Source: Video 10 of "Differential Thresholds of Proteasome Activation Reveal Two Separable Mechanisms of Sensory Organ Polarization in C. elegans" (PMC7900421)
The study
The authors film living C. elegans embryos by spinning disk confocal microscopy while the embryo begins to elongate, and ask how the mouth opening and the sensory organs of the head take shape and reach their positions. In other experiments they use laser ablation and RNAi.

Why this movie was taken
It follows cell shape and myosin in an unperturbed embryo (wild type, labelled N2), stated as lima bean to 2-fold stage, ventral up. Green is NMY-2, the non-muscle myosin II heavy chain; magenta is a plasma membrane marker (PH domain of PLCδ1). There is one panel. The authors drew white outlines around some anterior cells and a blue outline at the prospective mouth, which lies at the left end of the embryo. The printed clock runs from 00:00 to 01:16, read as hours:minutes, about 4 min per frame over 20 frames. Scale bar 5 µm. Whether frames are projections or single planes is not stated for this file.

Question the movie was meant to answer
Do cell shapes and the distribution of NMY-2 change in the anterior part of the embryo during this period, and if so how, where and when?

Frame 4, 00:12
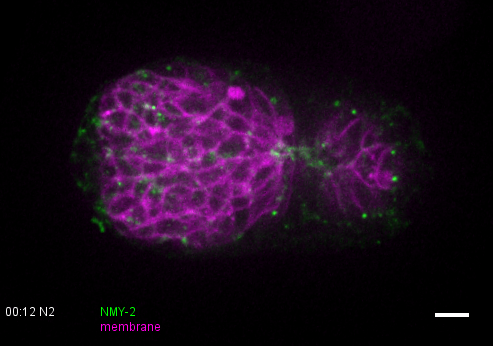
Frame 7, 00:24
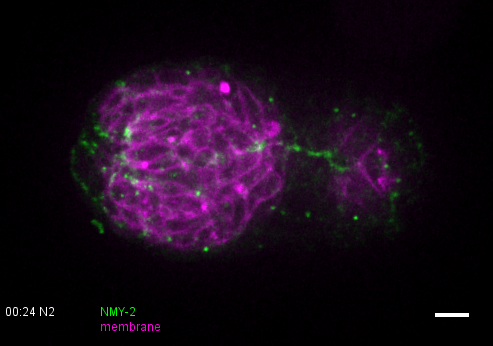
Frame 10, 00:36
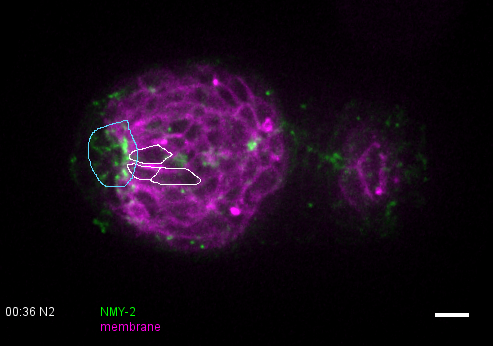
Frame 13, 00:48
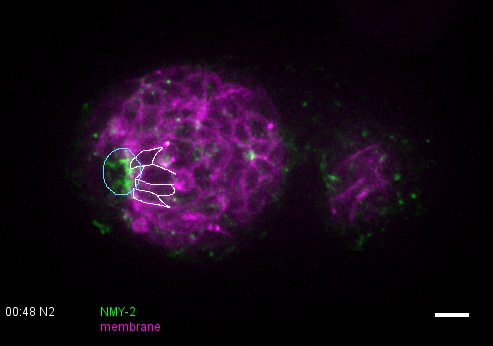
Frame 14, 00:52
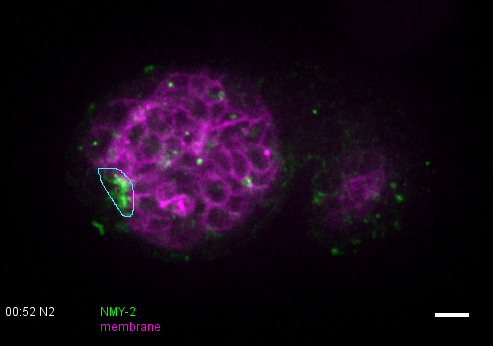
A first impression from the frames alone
Myosin at the mouth starts as two lateral patches that join into a cable, and the cable then shortens. NMY-2 gathers first on either side of the midline (00:20), stronger on one side by 00:24. It then joins into one nearly straight line across many cell ends (00:28) before the cells form a tight fan. By eye the line spans roughly 9 to 10 µm at 00:28 and about half that by 00:44, with most of this before the strong roll. This suggests a two-step process: two lateral organising sites fuse, then a multicellular cable shortens. That differs from each cell constricting its tip independently. Known work describes sensory-organ rosettes in this region, so the two patches may be left and right sensory-organ precursors (inference). The medial myosin may instead come from cells in the membrane-poor cap.

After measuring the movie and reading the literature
Myosin clusters converge on the future worm mouth
In one worm embryo, motor protein gathers in a left and a right cluster beside the future mouth, and the clusters are already drawing together before the space between them fills in, which fits many cell tips gathering at the mouth and gives no sign that a cable must form first.

What is missing comes first: no file shows myosin together with a cell-identity marker, nothing was cut, and the ventral movie is one embryo. Which cells carry the myosin, and whether the band pulls, are untested.

As the worm embryo starts to elongate, cells at the front of the head turn inward to make the mouth, and sense-organ tips gather round it. The first reader saw myosin begin as two side patches, join into a cable, and the cable then shorten.

The patches are real in this embryo. At 00:20 two blobs beside the midline are more than three times brighter than any other in the head; nothing comparable exists in the first three frames. A straighter, brighter band follows.

The strict order does not hold. The patches are already closing between 00:20 and 00:28, before a line exists, by four of five measures; the fifth, the broad low-level signal, shows no shrinkage until 00:44. At 00:28 the line is a row of three or four beads, becoming near-continuous only around 00:40. A midline focus outranks the weaker patch as early as 00:16. The bright core halves, the full span falls by about a quarter, and one connected-length measure does not fall at all.

I first claimed that closing speed stays the same before and after joining. Automatic tracking with 36 settings does not support that: it gives about 0.10 µm per minute before and 0.24 after. Faster closing once the band exists is therefore possible, and I raise the cable idea to about 15%.

The paper's other views suggest what the patches are. PAR-6 first marks mirror-placed clusters of non-amphid sense-organ pores with a midline focus, then arcs, then a tight group. Figure 7A puts arcade cells in the centre. The text says myosin marks these pores and precedes PAR-6. Of two end-on myosin panels, both start with many foci; one (NMY-2) later becomes two-lobed before merging, the other is unresolved. So a two-lobed stage may be genuine, but neither shows two sites first. I infer left and right sense-organ groups converging with midline cells, at about 70%.

The source already describes local clusters integrating into a broad zone, and its model draws myosin pulling by apical constriction, with no cable. Barnes and colleagues show bilateral neurons reaching the midline with the retracting pharynx, so passive movement also remains possible. What is left as new is a spacing curve from one embryo. End-on imaging with cell markers and a cut through the band would decide.

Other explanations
1. Two sites fuse into a cable that then shortens (first reader): about 15%, raised from 10%. For: two dominant patches at frame 6; a straight, near-continuous band by 00:40; automatic peaks close faster after frame 8 (0.24 v 0.10 µm/min); a two-lobed stage in S11 NMY-2. Against: closing starts before any line by 4 of 5 measures; midline focus present at frame 5; beaded at 00:28; connected-piece length does not shorten. No test of tension.
2. Patches are amphid organs: under 5%. Amphid pores lie farther out and lag (Figs 1A, 7A).
3. Roll or drift makes the convergence: under 5%. Midpoint and width steady to frame 11; main shift in frames 12-14.
4. Medial myosin comes inward from the membrane-poor cap: about 10%, compatible with the best reading; not trackable at 4 min steps.
5. Movement is passive, dragged by pharynx retraction (PMC7544503) or pushed by head enclosure (source Fig 9B): not separable here; concerns force, not cell identity.

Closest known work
Nearest, opened: PMC7900421 (source). Same: myosin at the mouth, local clusters integrating, mirror-placed pore clusters converging. Differs: shown with PAR-6 or lateral NMY-2, not as ventral myosin patches over time. Left as new: one spacing curve from one embryo.
PMC7544503 (opened by passages): bilateral ventral neurons move 25 µm in 60 min to the midline, coupled to pharynx constriction through HMR-1. Same bilateral convergence; no mouth myosin in the passages read.
PMC6400498 (opened by passages): amphid rosette carried by epidermis. Different organ.
PMC8126771 (abstract only, in search): a true actomyosin purse string in the mouse neuropore; no equivalent shown here.

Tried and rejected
Withdrawn: 'constant closing rate before and after joining', which depended on hand-picked peaks and frame 5. Half-maximum span dropped (reports one patch, 2.8 µm at frame 8). Connected-component length depends on threshold (3.1-8.6 µm at frame 8). A midline spot as roll landmark failed because the peak finder jumped. S11 foci were counted over whole panels, so shares include pharynx and amphid signal, and one fixed bright focus at (105, 79) may be debris; MLC-4 top clusters could not be assigned. PAR-6 movies were read by eye, not tracked. Literature searches found no mouth myosin cable in C. elegans.

